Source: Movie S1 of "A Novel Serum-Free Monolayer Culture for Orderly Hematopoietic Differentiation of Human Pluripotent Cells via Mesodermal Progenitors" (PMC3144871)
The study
The authors grow human embryonic stem (ES) and induced pluripotent stem (iPS) cells as flat colonies on Matrigel-coated dishes, without serum or animal-derived stromal cells, and change the added cytokines step by step to direct the cells towards blood lineages.

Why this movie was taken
It covers the initial differentiation, day 0 to day 6. On day 0 (colony about 500 µm across in the standard protocol) maintenance medium is replaced by serum-free differentiation medium with BMP4; on day 4 BMP4 is replaced by VEGF and SCF. One single colony is followed. The cell line is not stated for the movie (the paper mostly shows the ES line KhES-1 as representative). Greyscale transmitted-light time-lapse, probably phase contrast, single panel, with no fluorescent marker mentioned. Images were taken every 8 min on a Biostation IM. The file opens with a title card, 'Supplemental Movie 1 (Day 0-6)'; many frames are duplicates. No clock or scale bar is visible in the frames checked.

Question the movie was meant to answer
Does the form of a single colony change over the first six days of differentiation, and if so how, when and where?

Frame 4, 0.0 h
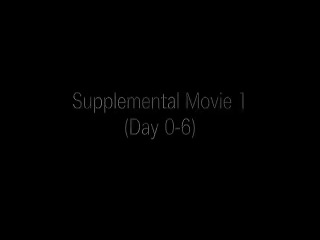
The system is a single colony of human pluripotent stem cells, ES or iPS, growing as a flat epithelial sheet on Matrigel. In such colonies E-cadherin junctions bind the cells to one another, integrins anchor them to the laminin-rich matrix, and FGF and Activin/Nodal-type signalling keeps OCT4 and NANOG active. Replacing maintenance medium with serum-free medium plus BMP4 should activate SMAD1/5/8. In other work on human pluripotent cells, BMP4 together with the cells' own WNT and Nodal signals induces a primitive-streak-like state and then mesoderm, often with an epithelial-to-mesenchymal transition, although BMP4 can also drive extraembryonic fates. Cells at a colony's edge often respond first, because their receptors are more accessible and secreted inhibitors are less concentrated there. From day 4, VEGF and SCF should support KDR- and KIT-bearing progenitors of blood and endothelium.

The experiment asks whether the colony stays a compact sheet or changes form, and whether its margin and centre behave differently. With no marker, shape, texture and migration can suggest a fate but cannot prove it.

This frame is only the title card announcing days 0 to 6, so no cells are visible and the colony's starting state cannot yet be judged.

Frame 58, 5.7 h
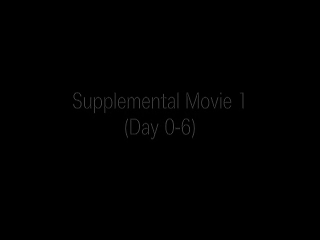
The colony has still not come into view: the title card fills this whole interval, so nothing can be said about how the cells responded to BMP4 or what form they started from. The 5.7 h on the label counts the card and does not represent culture. The labels also space the frames about 6.3 min apart, although images were taken every 8 min. If each frame is one image, the file spans more than seven days of culture, not six, and the first images may show the colony before day 0.

This matters for the biology because the first hours of BMP4 are when SMAD1/5/8 phosphorylation would be expected; in other work on human pluripotent cells it rises within about an hour of adding BMP4, well before any change of shape. The first image of the colony should therefore be read as a baseline, possibly of cells that have not yet met BMP4, against which spreading, thickening or loosening of the margin can be judged.

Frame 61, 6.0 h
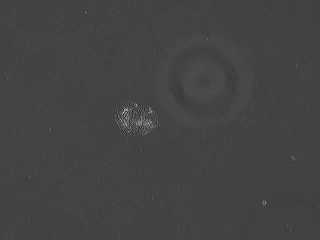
The colony now appears as a compact, oval epithelial island with a continuous margin, the form expected of pluripotent cells that still hold together through E-cadherin junctions and cortical actomyosin tension. No cells are seen leaving its edge, and the surrounding matrix is empty apart from scattered small particles, probably debris or single dead cells. Any spreading cells that appear there later are therefore likely to come from this colony.

The interior is already uneven, with brighter patches among finely granular, tightly packed cells. These patches may be places where cells are piled up, rounded for division or dying on top of the sheet; contrast alone cannot separate these, and they are not evidence of early fate differences. The large faint rings beside the colony are probably an out-of-focus optical feature, not cells.

This is the baseline, but its culture age is uncertain. The cells may still be in maintenance medium, and one image cannot show whether BMP4 signalling has begun.

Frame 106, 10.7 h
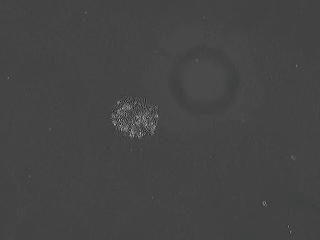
The colony is spreading over the Matrigel as one cohesive sheet. Its footprint grows gradually, by roughly a third in under five hours, while no cell separates from it. Human pluripotent cells usually take about a day or more to double, so division alone would probably give only 10 to 20 per cent. The rest is probably cells flattening and edge cells pulling outward on integrin adhesions with actin-driven protrusions, though recovery from plating or the medium change could look the same.

The advance is uneven: one flank hardly moves while the other margins move out, and the outline becomes rougher. This suggests locally different traction or adhesion, but protrusions are not resolved. Inside, the separate bright patches break up into a more even granular texture, consistent with cells rearranging or piled areas thinning, though a small focus change could contribute.

Cell–cell cohesion persists, so this is not a visible epithelial-to-mesenchymal transition, and without an untreated colony the spreading cannot be credited to BMP4.

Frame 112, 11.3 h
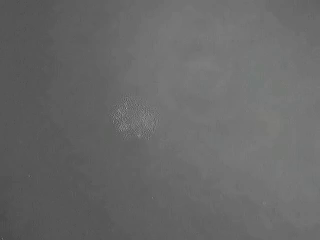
The colony keeps its sheet but sheds many of the bright, rounded bodies on it. Within about 20 minutes of the last view, and before the field brightens, more than half of the bright bodies disappear, while the footprint stays almost the same. Several particles that had rested on the surrounding Matrigel for hours vanish at the same moment, whereas a few firmly stuck ones stay. This pattern favours a medium change that washes off loosely held material, although no flow is visible.

The shed bodies were therefore probably dead or rounded cells lodged on the sheet, and the cells beneath remain joined. The piled areas I suggested at 10.7 h may have been partly such bodies. No cell is seen crawling from the margin, and slow spreading would add too little in this time to separate from the blurred edge.

The field then brightens and the faint ring fades. That part is optical and would by itself hide some of the cells' grain, so how much of the loss lasts can only be judged once contrast returns.

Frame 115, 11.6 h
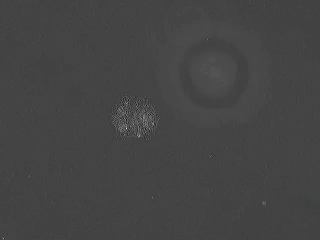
The living sheet has not visibly changed: it remains cohesive with nearly the same footprint and place on the Matrigel, and no cell is seen outside its margin. About 20 minutes is too short for slow spreading to show, and any transcriptional response to growth factors would be hidden from transmitted light.

The darker background, the faint ring and the cells' fine grain return together, so that part of the fading was optical. The loss of loose material was not: only about half as many bright bodies stand out as at 10.7 h, and several particles that had lain on the surrounding matrix stay missing, while firmly attached ones are still in place. A medium change that washed the dish explains both. It removed cells or debris resting on the colony without opening holes in it, as expected if the sheet is held by cadherin junctions and integrins while dead or rounded cells are not.

The interior remains uneven, with granular patches on both flanks and a duller band between them. These are probably thicker and flatter parts of the sheet, but thickness cannot be measured here, and neither texture identifies a fate.

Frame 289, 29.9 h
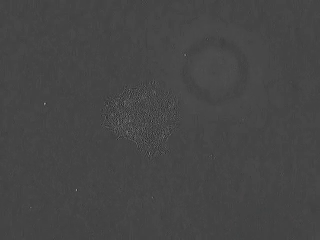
The colony has kept spreading as one sheet, and its footprint about doubles: roughly 1.3-fold in the first half of the interval and 1.4- to 1.5-fold in the second. At the stated 8 min per image this took about 23 h, so cell division could supply much of the growth, with flattening and outward crawling making up the rest. The margin becomes lobed with concave stretches between lobes, as expected if some edge cells pull ahead while junctions hold the sheet together. No cell scattering is visible.

While it spread, the colony accumulated bright, rounded bodies, mostly on one flank and near the margin. One cluster persisted for hours, too long for single mitoses, so these are probably dying or extruded cells. They then disappear within about 20 minutes, and loose particles around the colony change while fixed ones stay. A medium change probably washed them off, as at about 11 h. The two washes are 180 images apart, exactly 24 h at 8 min each, which fits a daily medium change and suggests that the label hours run about a fifth short. Nothing yet shows that BMP4 was present during this spreading; this exchange could be the one that adds it. The remaining sheet looks flatter and more uniform, which does not reveal its fate.

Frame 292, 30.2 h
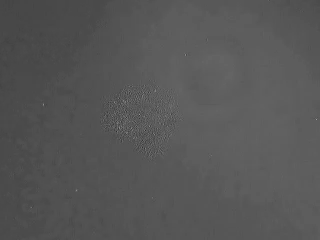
The colony keeps its form over these roughly 20 minutes: it remains one cohesive sheet with almost the same lobed footprint, including the concave stretch between lobes, and no cell is seen leaving it. At the recent rate, spreading would add only a percent or two in this time, which the blurred margin would hide, so a pause cannot be inferred. The uneven brightening of the field and fading of the ring are optical, and the slightly softer colony edge probably is too, so it should not be read as cells retracting protrusions.

The cells' granular texture stays visible under this different lighting, yet the large clusters of bright, rounded bodies have not returned. That makes their real loss from the sheet more likely than simple hiding by low contrast. The brightening follows their disappearance, the same order as at about 11 h, which supports a medium change as the cause. The fine, fairly even grain suggests closely packed, attached cells, but says nothing about whether they have begun mesoderm differentiation.

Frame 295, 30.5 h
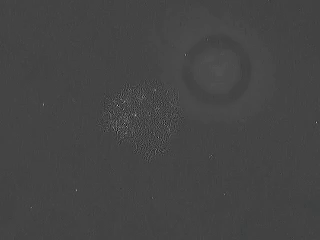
The colony has not measurably changed form. It remains one cohesive, lobed sheet, and no cell is seen leaving it. Its margin looks slightly farther out and more ragged on the flank opposite the ring and at the lower lobe. However, the cells' contrast rose as the darker background and the ring returned, so thin edge cells may simply be easier to see. Continued crawling is plausible, but about 20 minutes is too short to show it here.

The large clusters of bright, rounded bodies stay absent even with contrast restored, so low contrast did not hide them and they have probably really gone from the sheet. Only a few isolated bright points stand out in the interior. They could be cells rounding up for mitosis, which typically lasts about an hour, or single dying cells; how long each persists would help separate these. The rest of the sheet still looks closely packed, with no visible sign of cells scattering as in a full epithelial-to-mesenchymal transition.

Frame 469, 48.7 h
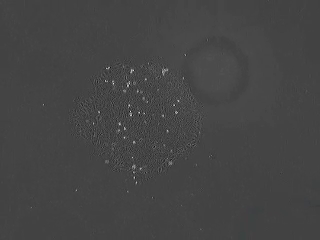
The colony is still spreading quickly as a connected sheet, covering roughly 2.4 times more Matrigel at a fairly steady pace. The interval is 18 h on the labels but about 23 h at 8 min per image; division might supply 1.6- to 1.9-fold in that time, and the rest is probably cells flattening and crawling outward. The concave stretch between lobes fills in, leaving a rounder colony, as expected if lagging edge cells catch up while junctions keep the sheet together.

Margin and centre now begin to differ: some edge cells show coarser, separate outlines, while the centre stays finely packed. If BMP4 was added at the 30 h medium change, this could be early BMP4-driven loosening, but cells have not clearly scattered, and the few bright bodies beyond the lower tip may be dead cells.

Bright bodies reappear within three hours, densest on the upper flank, then become sparser and more scattered. Most of the first to return lie in new places, away from the earlier clusters, so they are probably freshly shed or rounded cells and not the old ones coming back into view. Several persist for hours, which favours dying or extruded cells over mitoses.

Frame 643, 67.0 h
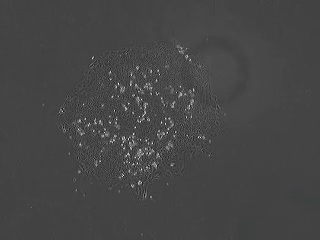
The colony is still advancing as a connected sheet, but more slowly: its footprint grows about 1.5-fold in 18 hours, against 2.4-fold before. Division alone could now supply that growth, although the margin must still crawl or be pushed outward over the Matrigel.

Centre and edge now differ clearly. Bright, rounded bodies increase several-fold, mostly after about 58 h, and gather in chains and clusters over the centre and lower half, while much of the outer band stays nearly free of them. Their accumulation in persistent groups favours dying or extruded cells, perhaps from crowding or differentiation stress, though cells piling into a second layer could look similar. Mitosis alone is unlikely to explain it. The chains might follow folds or boundaries in the sheet.

At the lower tip, cells stretch into parallel, outward-pointing streaks, suggesting stronger traction and local loosening. By the experiment's schedule BMP4 is probably still present, so mesoderm formation is plausible, but widespread scattering is absent and fate remains untested.

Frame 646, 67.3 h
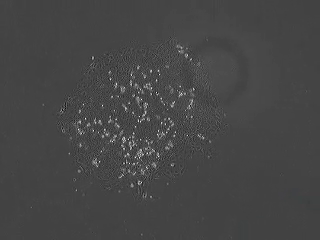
The colony keeps its form over these roughly 20 minutes: it remains a connected sheet with nearly the same margin, and no cell clearly leaves it. Division and crawling at the recent rate would add only a percent or two to its area, too little to see here.

The bright, rounded bodies largely hold their places in the same chains, arcs and clusters, with only small shifts between neighbours. They are therefore probably attached to the sheet or lodged on it, since freely floating dead cells would drift. The clearest local change is on the lower left flank, where a pair becomes a compact group of several bright bodies. A dying cell breaking into apoptotic fragments, or a few cells being extruded together, could act this fast, but loose debris settling there or a small focus difference could look the same.

The parallel streaks at the lower tip persist, so those cells still look stretched outward, although traction itself is not measured.

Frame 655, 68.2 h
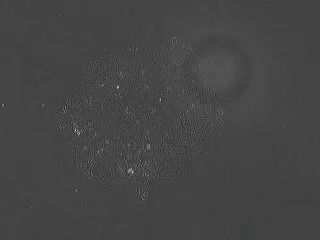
The colony has abruptly shed most of its bright, rounded bodies, while the living sheet beneath stays connected with nearly the same footprint. The chains and clusters vanish within about 20 minutes, before the field brightens, and most stay absent when contrast returns. Several loose particles beside the margin go too, while others on the Matrigel remain in place. That pattern favours washing by a medium change, though no flow is visible. This wash comes 360 images after the one at about 30 h, which is 48 h at 8 min each; a two-day interval fits planned medium changes better than a spontaneous release by the cells.

The bodies were therefore probably dead or extruded cells lodged on the sheet, not firmly attached as I suggested at 67.3 h. The cells they covered form a fine, continuous layer without obvious holes, which also argues against a stable second layer. One group on the left flank persists; another near the lower edge appears afterwards, by settling or fresh extrusion.

Separate cell outlines at the margin and the stretched lower tip remain visible, so edge loosening stays plausible, but the cells have not scattered.

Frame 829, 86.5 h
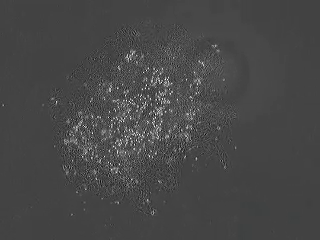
The colony is now building up at its centre more than it spreads. Its footprint grows only about a quarter in 18 hours, less than normal division could supply, so cells are probably crowding, piling up or being lost.

Bright, rounded bodies return within three hours of the apparent wash, then increase steadily to several hundred. They gather over the centre and left flank, leaving much of the outer band sparse. Continuous extrusion and death in a crowded centre would produce this, but their fairly uniform size and close packing also fit living cells rounding up into a second layer. My argument against layering at 68.2 h therefore applied only to that moment. They are not evidence of blood cells; BMP4 is probably still present.

The margin also becomes less even. By about 74 h the lower right edge draws back into a notch, beside which a narrow spur of elongated cells extends and persists. This suggests local tension and loosening, while most cells remain joined without widespread scattering.

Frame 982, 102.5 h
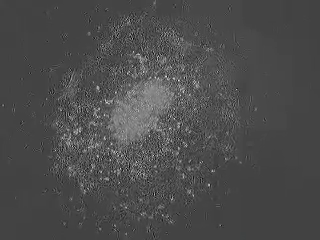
The colony is now splitting into two domains: a centre that condenses into a thick mass and a periphery that loosens into separate cells. From about 94 h, smooth, dense patches appear beneath the central bright bodies, join into a crescent by 97 h, then shorten and broaden into a compact oval. Individual cells can no longer be made out there, as expected of a multilayered mound. Cadherin adhesion and actomyosin contraction probably drive this, though local overgrowth could contribute.

The bright bodies vanish where the mass forms but persist around it, so many were probably living cells in a second layer that joined it, and my earlier leaning toward dying cells was too strong. Some debris could also be trapped.

From about 97 h, single cells appear beyond most of the margin and the notch fills. This is the first clear scattering, consistent with epithelial-to-mesenchymal transition and mesoderm formation. No wash-like loss of bodies or flash of the field has occurred since 68.2 h, so the medium was probably not exchanged in between. If BMP4 was added at the 30 h exchange, scattering begins about three and a half days later, still in the BMP4 phase, so VEGF and SCF probably did not start it.

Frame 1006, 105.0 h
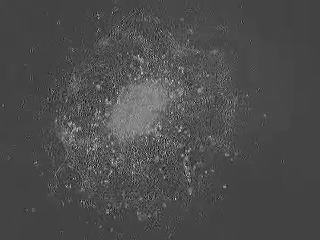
The central mass is rounding up while the periphery keeps loosening around it. Its long axis shortens slightly, the indentation on its upper left flank fills and its edge becomes smoother, but its projected area stays much the same. The mass is therefore changing shape more than growing, as expected if strong cell–cell adhesion and cortical actomyosin tension act like surface tension and pull a multilayered aggregate toward a sphere. Incorporation of neighbouring cells at the filled indentation could contribute.

In the periphery, the scattered zone moves farther out, most clearly on the left flank and at the top. On the lower left some cells line up in curved, elongated streaks, and bright bodies form a chain on the lower right. This supports continuing epithelial-to-mesenchymal-like migration, although fate is unmarked.

At 8 min per image, about 47 h have passed since the last wash, so the next medium change is probably due. The bodies are still in place, and both the condensation and the scattering are already under way under the existing medium, so they cannot be credited to the cytokines that come next.

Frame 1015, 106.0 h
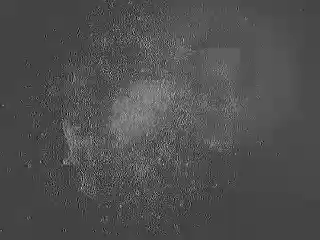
The colony has abruptly shed most of its bright, rounded bodies, while the central mass stays firmly in place. They vanish within about 20 minutes, including most of the chain on the lower right and most of those around the mass, before the field brightens, and stay gone once contrast returns. This resembles the 68.2 h loss and again favours washing. It comes 360 images later, another 48 h at 8 min each, and so 96 h after the exchange at about 30 h. The protocol separates BMP4 addition from the change to VEGF and SCF by four days, so this is probably that change, and the exchange near 30 h was probably day 0. The spreading seen before about 30 h would then belong to cells not yet given BMP4.

The lost bodies were weakly held, probably dead or extruded cells, although loosely attached living cells could also detach. The mass keeps nearly the same outline, as expected of cohesive cells anchored to the sheet.

On the left flank, a concave, thickened edge replaces the curved streaks and persists, suggesting that the sheet lifted, folded or recoiled under tension. Scattered cells remain beyond it and appear farther out at the top, though contrast could exaggerate that advance. An hour is too soon to credit VEGF or SCF with any new fate.

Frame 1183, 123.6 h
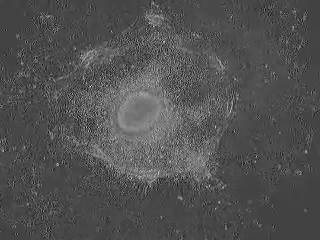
The colony is now contracting at its core while loose cells migrate away outside it. The central mass shrinks to roughly 60 per cent of its projected area, rounds up and gains a sharp rim, so it is probably drawing up into a dome under cadherin adhesion and actomyosin tension. Cells leaving it could contribute, because a dense granular collar develops around it from about 115 h. The rim itself may be a phase halo, so it does not prove a cavity.

The connected sheet gains thickened, straight or concave edges between corner-like points, first at the lower left, then on the right and at the top. This suggests contractile cables strung between adhesion points and supports the tension reading at 106.0 h. By the end, the lower edge and upper corner draw inward, so the sheet is retracting.

Beyond it, scattered cells reach much of the field's edge, as expected of continued mesenchymal-like migration. VEGF and SCF may now support them, but cell fate remains unmarked.

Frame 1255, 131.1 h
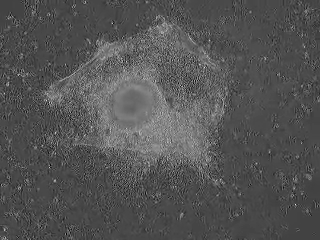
The connected sheet is now pulling in as a whole around the central mass. Its lower edge moves steadily inward and straightens, its upper corners shift, and the upper left margin tightens into a thin, nearly straight line between two thickened corners. This fits actomyosin tension carried across cell junctions and held at a few matrix adhesions; weakening adhesion could produce the same retraction.

Where the lower edge withdraws, a dense field of separate cells remains on the Matrigel. The sheet may therefore be sliding off a migratory layer beneath it, although new outward migration could also fill that ground.

The mass stops shrinking and turns from oval to nearly circular, while its bright rim softens, perhaps as it rises out of focus. The granular collar thickens toward the lower right, and late on a sharp crease separates it from the thinner upper right sheet, suggesting that retracting tissue is compacting or folding. VEGF and SCF may influence this, but no blood or endothelial fate is shown.

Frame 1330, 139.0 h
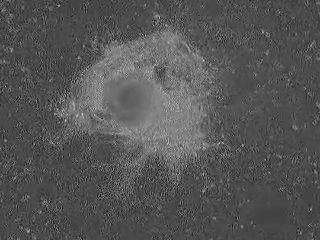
The connected sheet is giving way at some anchors and gathering into a smaller, thicker collar around the mass. The taut upper left edge loses its straight line within about an hour, then curves around the mass, leaving a cluster of cells behind at its former left corner. This is what a tensed edge should do when an adhesion fails, and it strengthens the actomyosin-tension reading. The top and right margins draw in more slowly.

The thin upper right area fills with dense, granular tissue until only small gaps remain, and the crease beside it fades, so retracting cells are probably packing or overlapping there. Below, the loose cells become arranged in radial streaks separated by sparser ground, suggesting cells aligned along traction lines or left by the withdrawing sheet.

The mass now looks roughly half again larger in projected area, and darker, with a blurred rim. Thickening, recruitment of collar cells or defocus as it rises could explain this; growth is not established. VEGF and SCF may act here, but fate remains unmarked.

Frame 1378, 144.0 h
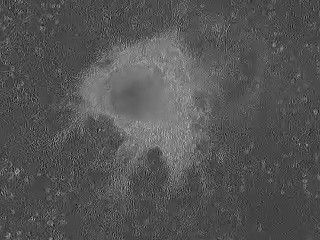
The connected sheet is still contracting into a tighter collar around the mass, but parts of it remain tethered to the Matrigel. The left corner moves steadily inward and the right margin also retreats, so the collar loses perhaps a quarter of its footprint. The remaining gaps beside the mass close, as expected if actomyosin tension packs the cells together.

Retraction is uneven. Elongated cells trail from the left corner like a retraction tail, and two dense arms persist below. The lower left edge, earlier taut, bows inward between these holds. That suggests strong adhesion at a few sites, although cells streaming along the arms could help maintain them.

In the last hour the field loses contrast and brightens as at the earlier medium changes, 360 images or 48 h after the previous one, so this is probably the day 6 exchange that ends the VEGF and SCF step. The mass, collar and tethers stay in place through it. The mass kept about the same size until then, and its later spread toward the right is too blurred to count as growth. Separate cells still occupy much of the surrounding matrix.

By about day 6 the colony has thus become a dense core, a contracting collar and a scattered periphery. VEGF- and SCF-responsive progenitors may be present, but form alone cannot identify them.

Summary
Human pluripotent cells grow as an epithelial sheet, joined by cadherin junctions and anchored to Matrigel by integrins. In other work, BMP4 drives such cells towards mesoderm, often with epithelial-to-mesenchymal transition. Medium changes near 11, 30, 68, 106 and 143 h on the labels wash loose bodies off the colony or, at the last, disturb the field. At 8 min per image they lie 24, 48, 48 and 48 h apart, which fits days -1, 0, 2, 4 and 6; the companion movie, titled from day 6, opens on this colony just after the last one. Label hours therefore are not culture age, and BMP4 was probably added near 30 h.

The colony began as a compact island (6.0 h) and about doubled between 12 and 30 h, probably before BMP4 and not clearly faster than division allows. It then grew about 2.4-fold by 49 h, more than division should supply. Spreading slowed by 67 h and rounded bodies accumulated over the centre. From about 94 h, central cells condensed into a thick mass; from about 97 h, single cells scattered beyond the margin. Both began before the probable VEGF/SCF switch near 106 h. The mass then rounded, while the connected sheet developed taut edges and, from about 120 h, retracted into a collar. By 144 h a dense core, a tethered collar and widely scattered cells remained. Actomyosin tension probably drove the contraction, but it was not measured.

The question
Yes: this movie clearly shows the colony's form changing, with centre and margin behaving differently. A compact sheet (30.5 h, about day 0) becomes a broad, connected sheet with central rounded bodies (67.0 h, about day 2). By 105.0 h (about day 4) a thick mass occupies the centre and separate cells lie beyond the margin. By 144.0 h (day 6) the sheet has contracted around the mass, while loose cells cover much of the field. The main transition falls at about 94–97 h on the labels, probably near day 3.5, late in the BMP4 phase.

The movie only partly explains why. It follows one colony without an untreated control, so neither cytokine's effect is isolated, and without markers, mesoderm, blood or endothelial fate is unproven. The day assignments rest on the spacing of the medium changes, not on a clock.

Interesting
1. Central condensation and peripheral scattering began within about four hours of each other. They could be two responses to one signalling gradient, or central contraction could loosen the edge. The timing is fairly secure, the link a guess. Live E-cadherin and brachyury reporters, with BMP4 or myosin inhibition at about day 3, would test it.

2. Rounded bodies returned soon after the washes near 30 and 68 h, mostly in new places after the first, and those over the centre disappeared as the mass formed. They may mix dying, extruded cells with living second-layer cells. I am confident they accumulated, but unsure what they are. Caspase and viability dyes, with nuclear tracking and recovery of washed-off cells, would separate these.

3. A taut upper left edge gave way after 131 h, and the sheet withdrew to expose separate cells. A contractile epithelium may overlie a migratory layer. Tension is likely, layering uncertain. Laser cuts and blebbistatin would test tension; confocal sections stained for E-cadherin and mesoderm markers would test layering.

